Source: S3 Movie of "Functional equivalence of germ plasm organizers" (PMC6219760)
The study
The authors compare two germ plasm organizer proteins, Bucky ball (Buc) of zebrafish and Oskar of Drosophila. One part asks about the material state of Buc assemblies, using 1,6-hexanediol, a solvent reported to dissolve hydrogel-like but not amyloid-like protein assemblies.

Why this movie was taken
It is the untreated control (Co) for a companion movie of a hexanediol-treated oocyte. It is a confocal time-lapse of a living stage Ib oocyte from a Buc-GFP transgenic female, in which Buc-GFP is expressed under the buc promoter. Green is Buc-GFP; the green structure is the Balbiani body, the germ plasm-harbouring aggregate of the oocyte. No other marker is described. Single panel, 160 frames. The printed clock runs from 0 to 01:19:29.868, read as h:min:s, so about 30 s per frame if evenly spaced. Scale bar 20 µm. S1 Movie shows only the first 5 min of this recording.

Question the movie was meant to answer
Without hexanediol, what do the shape, position and Buc-GFP fluorescence of the Balbiani body do over the recording?

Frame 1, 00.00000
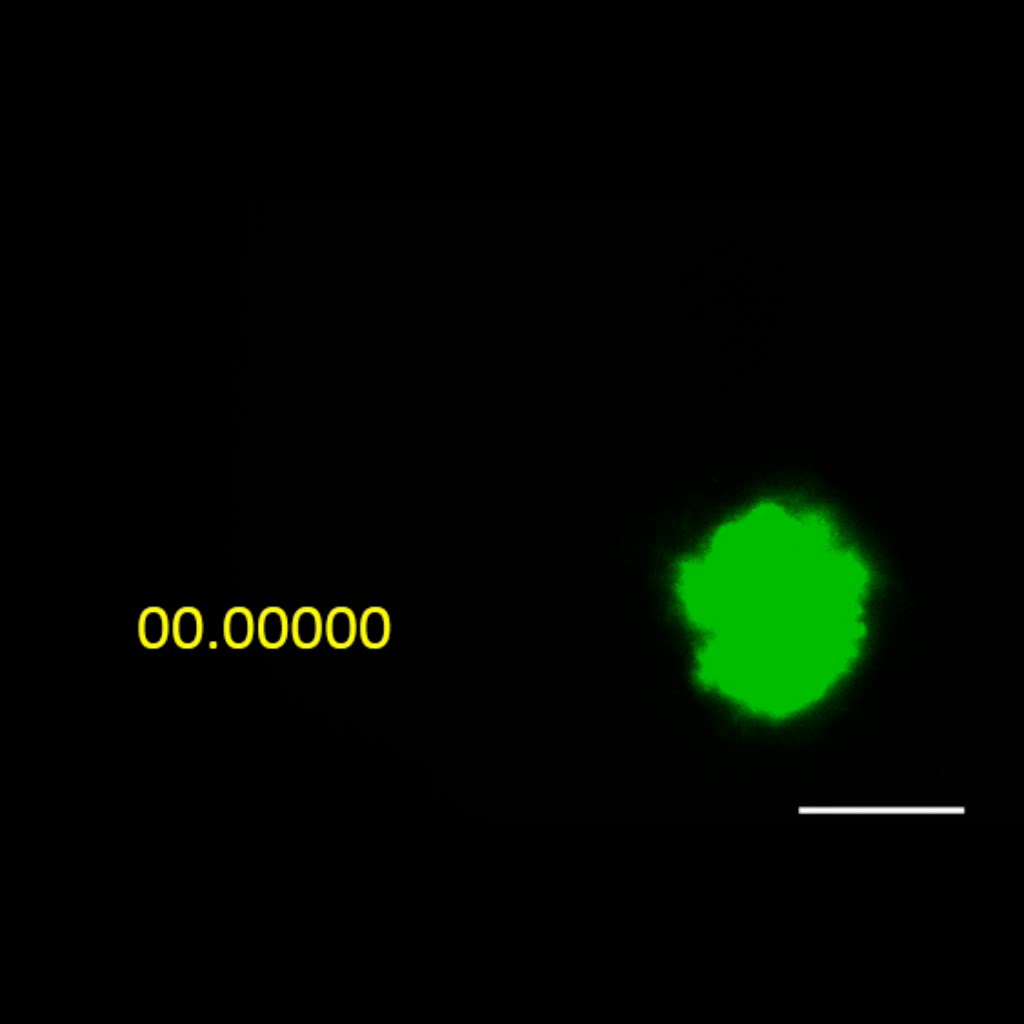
The Balbiani body of this stage Ib oocyte is a single, compact store of Buc-GFP, with almost no signal in the surrounding cytoplasm, so nearly all detectable Buc is in one aggregate. It spans about 23 by 26 µm. In other work, this assembly gathers mitochondria, ER and germ plasm RNAs such as nanos and dazl beside the nucleus. It then carries them to the future vegetal cortex and later disperses, leaving germ plasm for the embryo's germ cells. Oocytes lacking Buc form no Balbiani body, and its Xenopus relative Velo1 builds an amyloid-like network through a prion-like domain.

The experiment asks what holds Buc together. Hexanediol disrupts many weak, hydrophobic contacts but spares amyloid-like ones; this untreated oocyte shows what the body does without it, including under repeated imaging.

At the start the body is intact. Its margin is lobed, with a notch between two bulges on one flank, rather than the smooth circle expected of a free liquid droplet. That hints at a stiff or slowly relaxing material, though packed organelles could also shape it. The signal is clipped in the interior, so internal structure and modest dimming there would be hidden. Nucleus and cortex are unlabelled, so the oocyte's axis cannot be read.

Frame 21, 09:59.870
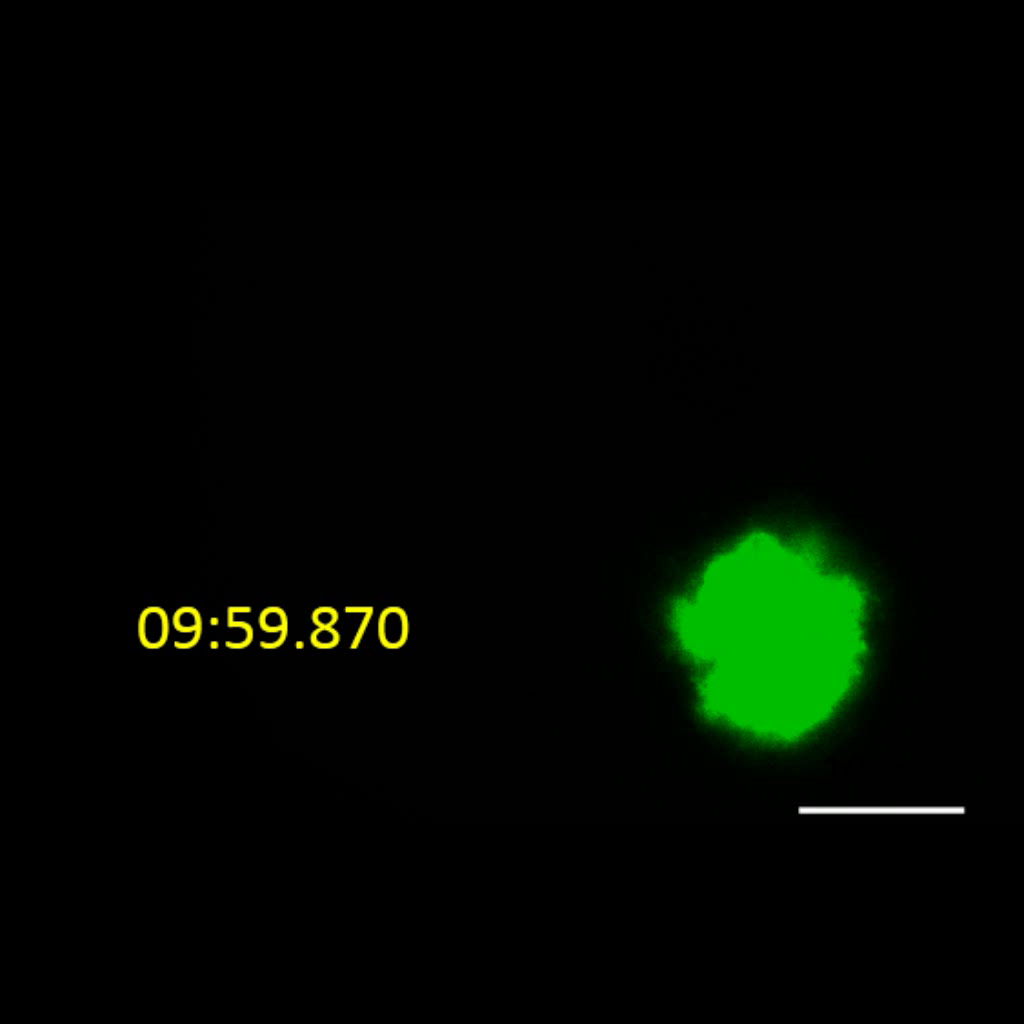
The Balbiani body stays one cohesive aggregate over these 10 minutes. Its lobes and flank notch keep their arrangement, and the notch, roughly 1.5 to 2 µm deep, does not fill in as it would in a freely flowing droplet this size. This modestly strengthens the case for a solid-like or very slowly relaxing Buc assembly, although enclosed organelles could also hold the shape.

The body moves about 3 µm as a unit, nearly all of it after the first minute and a half, and slowly turns by about 5°, its lobes and notch swinging together. A barely detectable step in the background, more than 40 µm away and probably the edge of the oocyte or follicle, shifts with it. The whole oocyte is therefore probably drifting and rolling slightly, rather than transporting the body inside it.

Buc-GFP has weakened at one shoulder, where a bright lobe fades over the second half into a dim haze. The brightest part of the body loses about 7% of its area while the faint outer outline keeps its size, as a focus change or tilt would produce; bleaching of the thinner edge or local loss of Buc remains possible. No fragments separate and the cytoplasm does not brighten, so the body shows no sign of dissolving.

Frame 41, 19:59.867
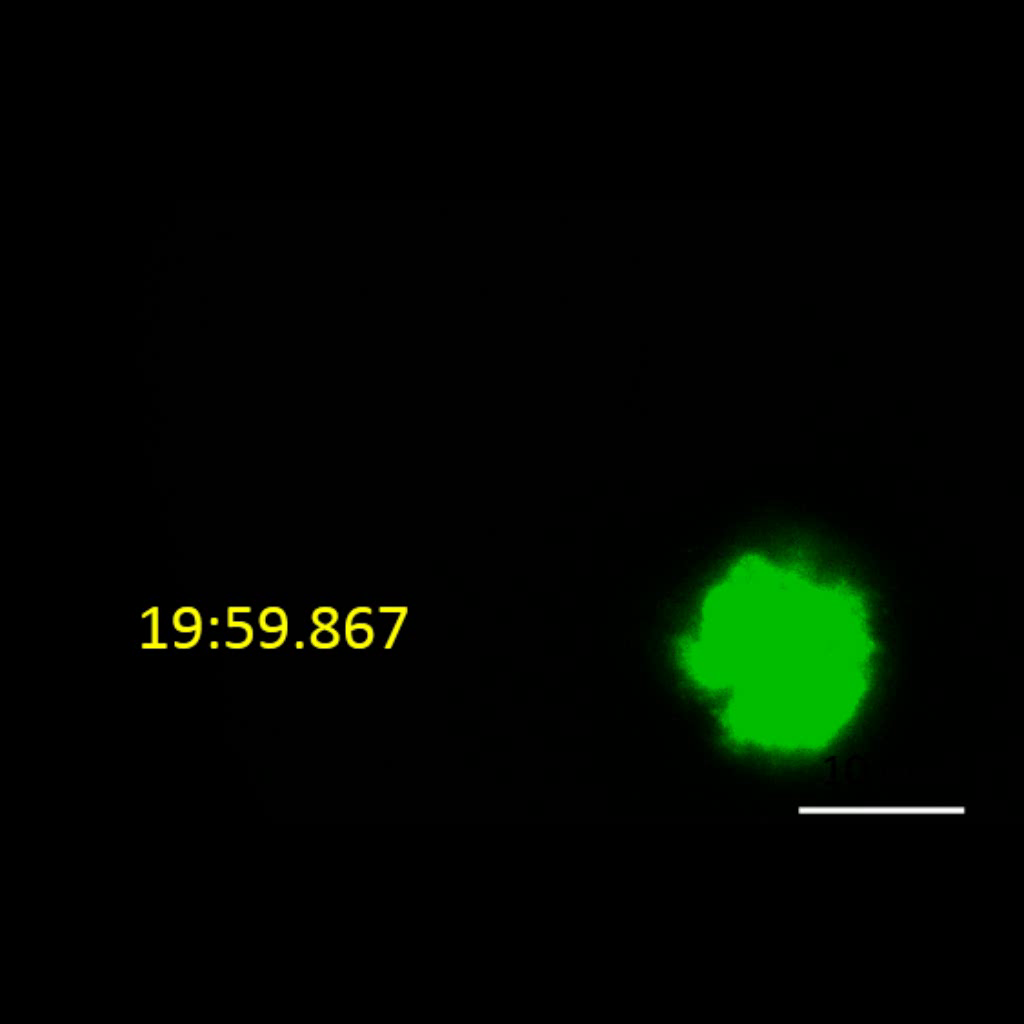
The Balbiani body turns slowly as one piece, by about 12° over these 10 minutes and in the same sense as its earlier 5° turn, while it shifts about 2 to 2.5 µm. Its notch, side lobe and top lobe all swing together, so the Buc assembly rotates without visible shear. The faint outer edge, probably that of the oocyte or follicle, has swung round with the body since the start. A slowly rolling oocyte explains this better than the body turning inside it.

The turn also changes how the outline looks. The lobe beyond the notch seems shorter and blunter largely because it has rotated; the body's long axis loses only about 0.6 µm and its width is unchanged, which a little tilt could cause. The flank notch stays open and is slightly deeper, about 2 µm, rather than filling in as in a relaxing droplet. This fits slow or solid-like material behaviour, though a tilt bringing in a different slice could also deepen it.

Buc-GFP keeps weakening at the already faded shoulder, and small dimmer patches appear just inside the margin. The haze around the body is thickest near 12 minutes, so focus is probably drifting; bleaching or local Buc loss could contribute. No pieces detach and the cytoplasm stays dark, so Buc shows no visible dispersal.

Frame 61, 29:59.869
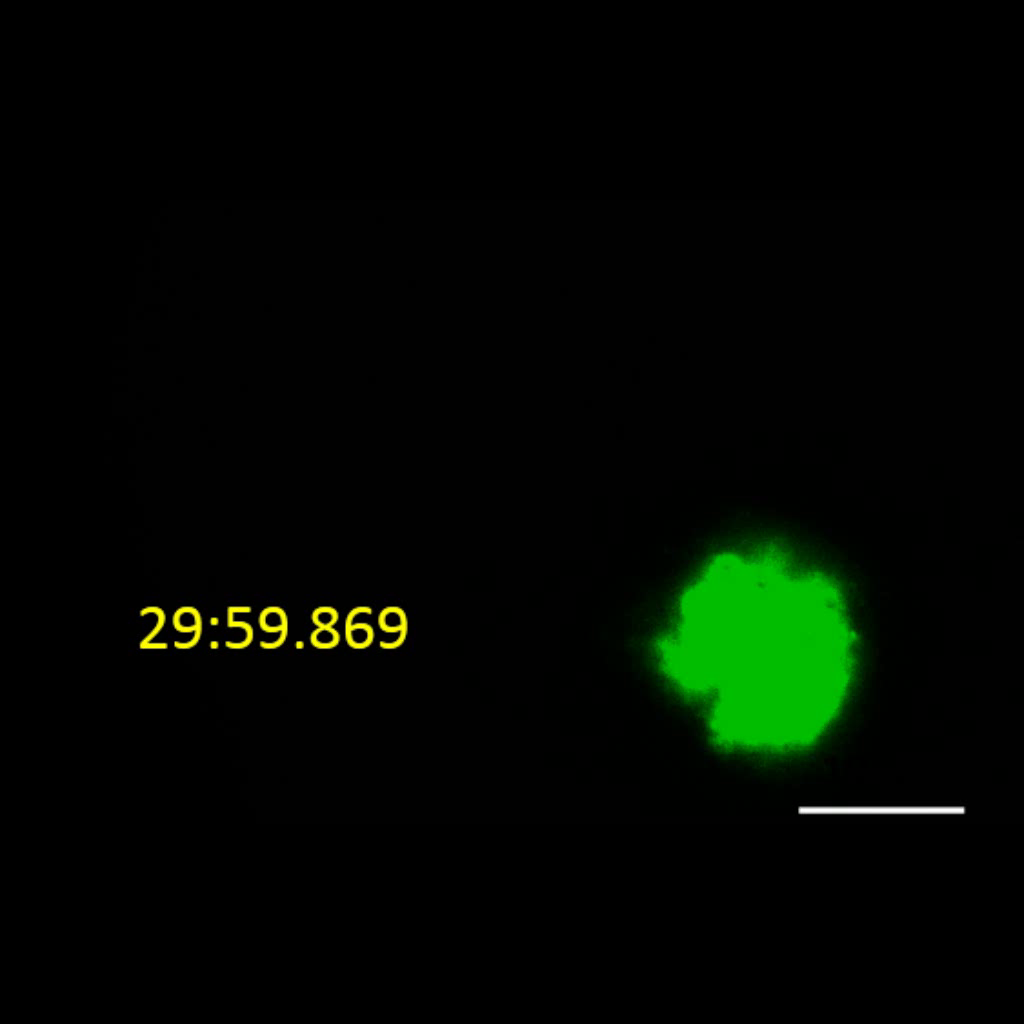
The Balbiani body remains one cohesive Buc assembly, with essentially the same overall span as ten minutes ago. Its flank notch stays open, now about 2.5 µm deep, and looks more square-cut as the dim fringe at the lobe beside it recedes, so there is still no sign of droplet-like rounding.

Submicron Buc-poor spots just inside the margin add new evidence. One beside the faded shoulder and another near the neighbouring edge can be followed for minutes and keep nearly the same place relative to the lobes, becoming clearer by the end. Buc in this outer region is therefore not visibly flowing or mixing. The spots are probably organelles or gaps that exclude Buc, emerging as mild bleaching or a focus change brings the signal below clipping.

The body shifts up to about 4 µm, mainly between 21:30 and 25:00, then wavers to a net 2.4 µm. It also turns a further 4 to 5° in the same sense as before, mostly after 27 minutes, so it has now rotated more than 20° since the start. The faint outer edge has kept its place relative to the body through that turn, which points to a slowly rolling oocyte and not to directed transport. The cytoplasm stays dark, with no visible Buc release.

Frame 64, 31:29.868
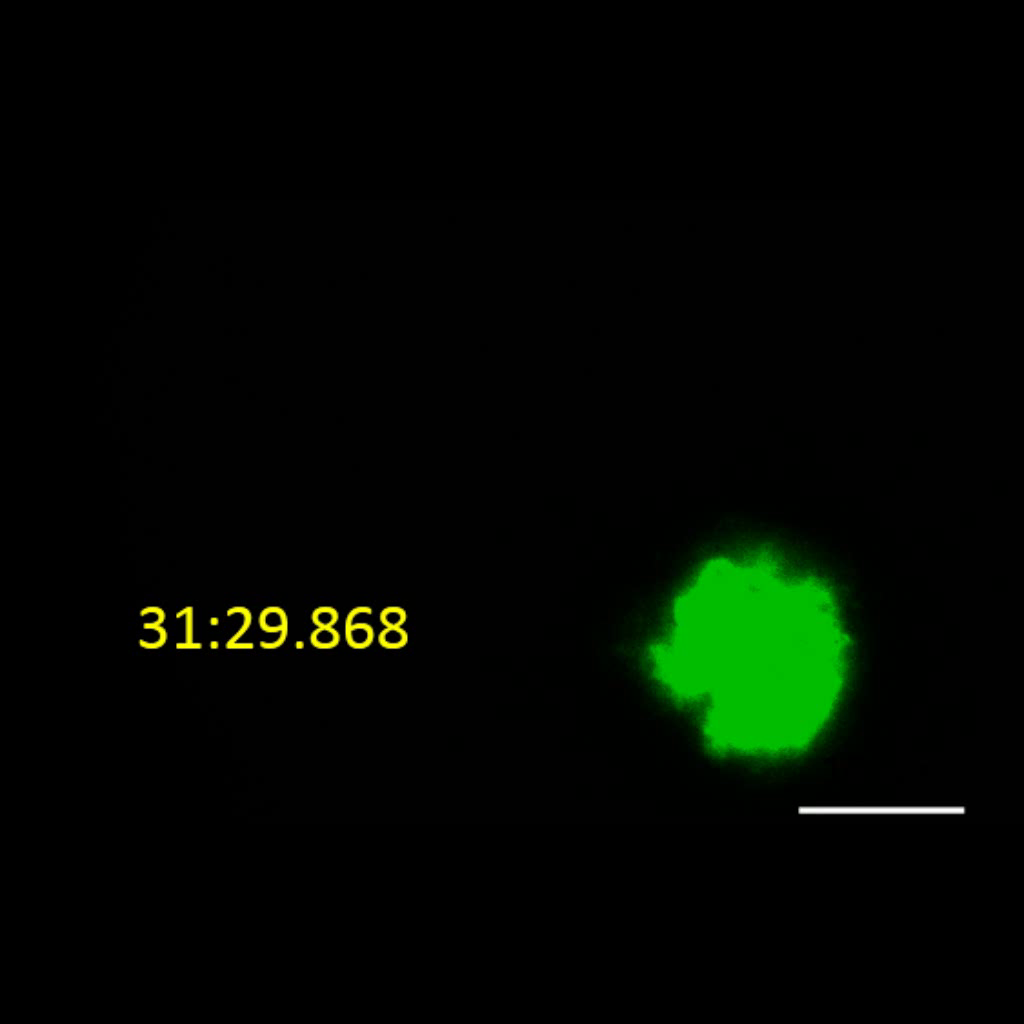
The Balbiani body moves as one piece and its Buc assembly does not visibly deform. Its notch, two marginal Buc-poor spots and small edge knob all shift together by about 1 µm, sideways in one direction first and then mainly in another. The two spots stay roughly 8 to 9 µm apart and keep their bearing to each other and to the notch, with no change beyond a few tenths of a micron.

This is a short but direct test of coherence: spots and margin are carried along together, so the outer material is not shearing or mixing detectably. That fits a solid-like or very slow assembly, although 90 seconds is too brief to exclude slow flow, and still structure does not show whether individual Buc molecules exchange. The oocyte's own drift probably causes the shift.

Faint variations in spot contrast come and go, so they are not evidence of Buc loss. No pieces detach and the cytoplasm stays dark.

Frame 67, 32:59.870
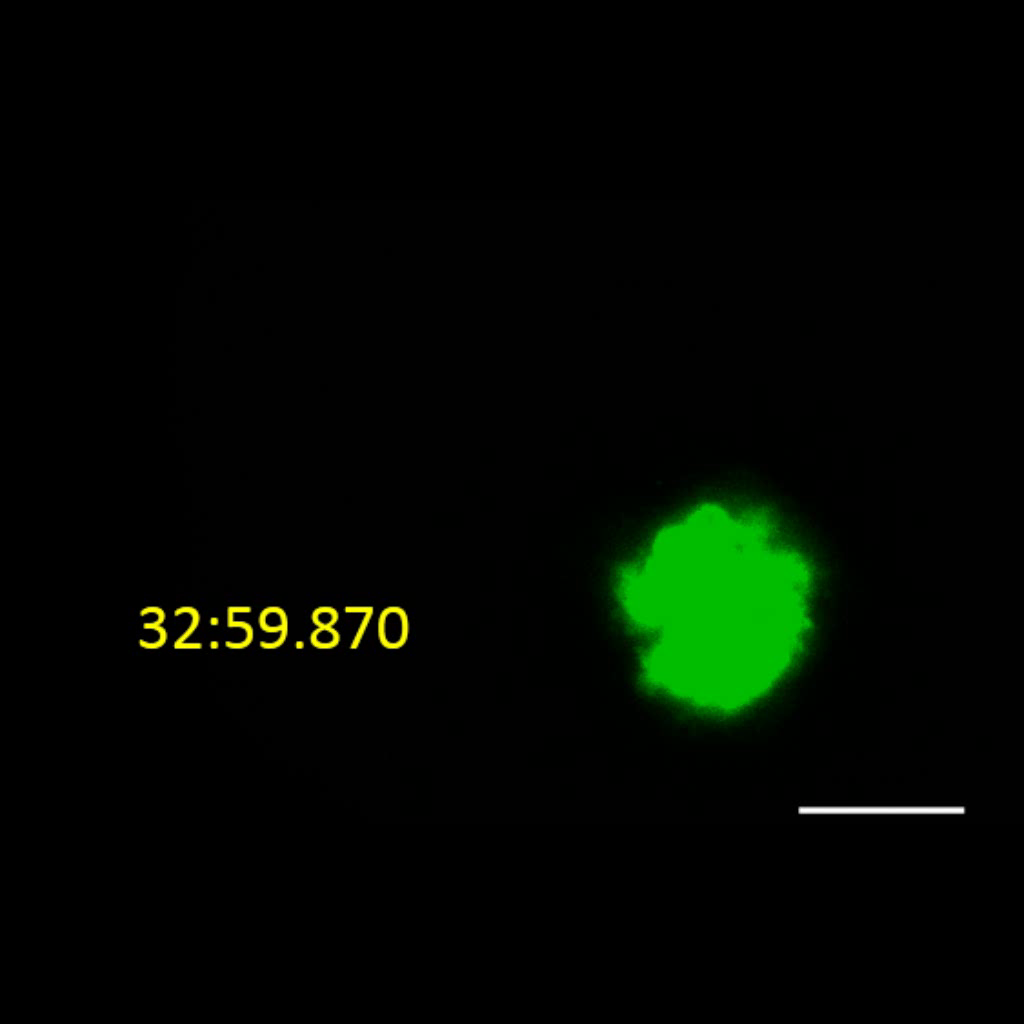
The Balbiani body turns and shifts as one rigid piece, the strongest test of coherence so far. It jumps about 8 to 9 µm, turns, then slides back sideways by a little more, for a net move of about 7 µm. The two Buc-poor spots, the edge knob and the notch all rotate by about 20° in the same sense, most of it before the final slide. The spots stay about 8 to 9 µm apart.

This abrupt turn runs opposite to the slow one of the first half hour and nearly cancels it, so the body is back within about 3° of its starting orientation and its lower end looks pointed again. The faint outer edge, probably that of the oocyte or follicle, swings through the same angle and keeps its place relative to the body. The whole oocyte has therefore probably rolled back in its medium, perhaps after a knock; the body turning alone inside it would leave that edge behind.

The lobes survive this motion without shearing or rounding, as a solid-like or very slow Buc assembly would. The notch looks slightly narrower, probably from slight tilt. No Buc-GFP fragments separate, and the cytoplasm stays dark.

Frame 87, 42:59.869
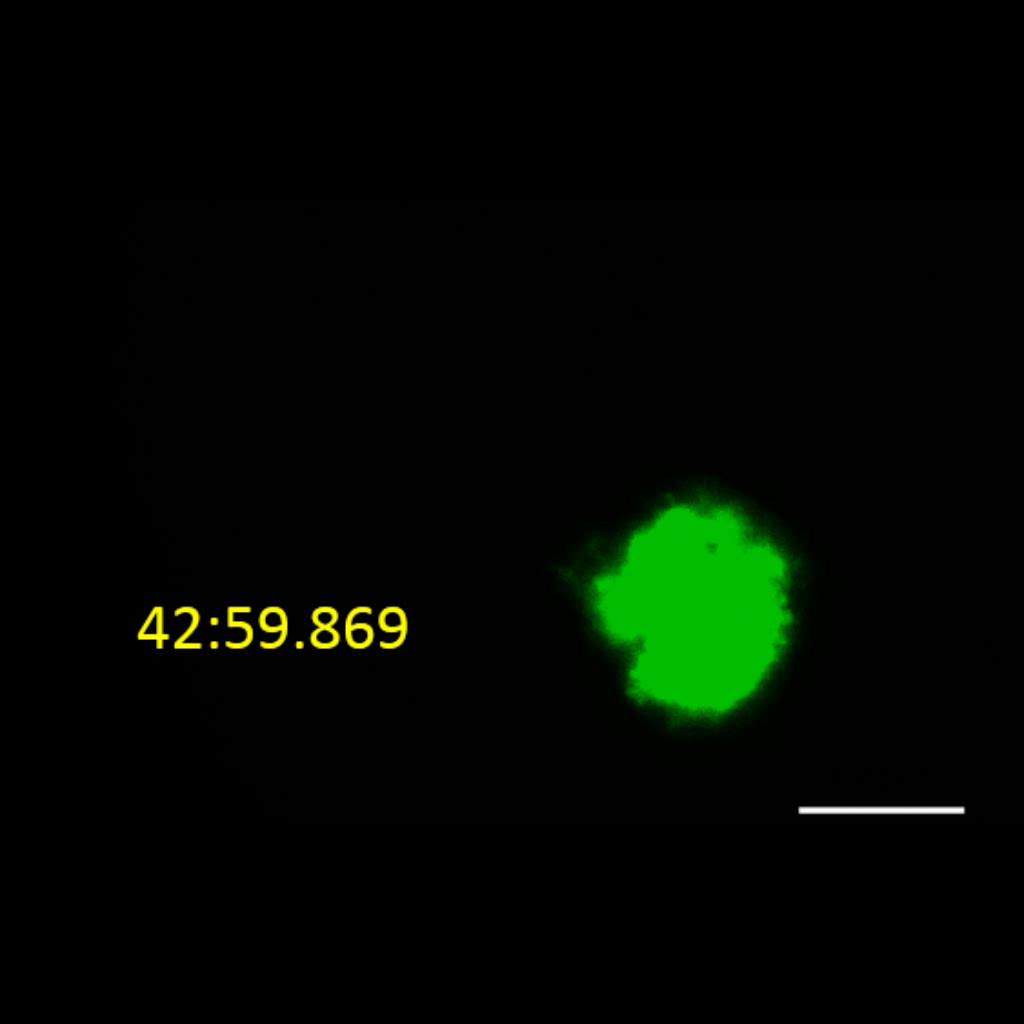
The Balbiani body comes back to near rest after its roll and remains one cohesive Buc assembly. It shifts about 3 µm, mostly within the first 90 seconds, then wavers by only about 1 µm, as an oocyte coming to rest would.

From about 35 to 43 minutes the body also resumes a slow turn, about 7° in the same sense as in the first half hour. The two Buc-poor spots stay about 8 to 9 µm apart while the line between them swings by a similar angle, so the Buc assembly rotates without detectable shear. The faint outer edge again turns with it, which fits slow rolling of the oocyte. The notch stays open.

Buc-GFP becomes better defined at the hazy shoulder beside the inner spot, and the haze around the body thins. Some of the earlier fading was therefore probably focus or tilt, not permanent Buc loss. Beyond the side lobe a faint blur sharpens into a Buc-GFP wisp that persists without spreading, so the surroundings are not entirely dark. Because it sharpens as the haze thins, it is probably a thin part of the body, or a sparse Buc assembly nearby, coming into focus; no fragment is seen detaching.

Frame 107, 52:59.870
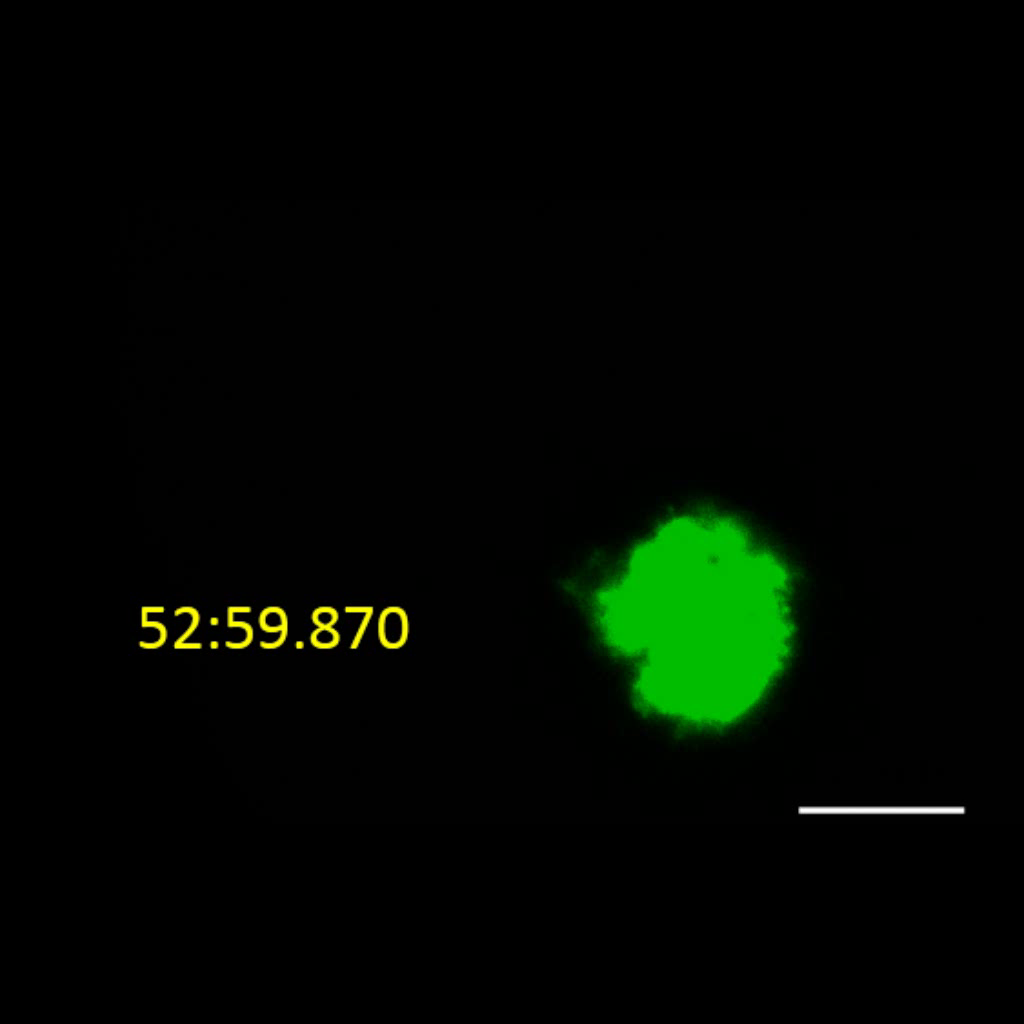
The Balbiani body stays at near rest and keeps its form, so the Buc assembly has now held its lobed shape for another 10 minutes after the roll. It drifts only about 1.3 µm as a unit, in two small steps in the first and last 90 seconds with sub-micron wavering between them, which again looks like residual settling of the oocyte rather than transport. The notch stays open, and its apex keeps its place relative to the inner Buc-poor spot to within about half a micron. The relative shift noted earlier has therefore not continued, which favours tilt over slow reshaping.

The Buc-GFP wisp beyond the side lobe persists and moves with the body, becoming slightly clearer without spreading. It is probably a thin extension of the body or Buc held in the same cytoplasm, not a piece drifting free. Small gaps along the opposite margin also look sharper at the end, probably from a slight focus change. Clipping still hides any interior dimming, but no dispersal of Buc is visible.

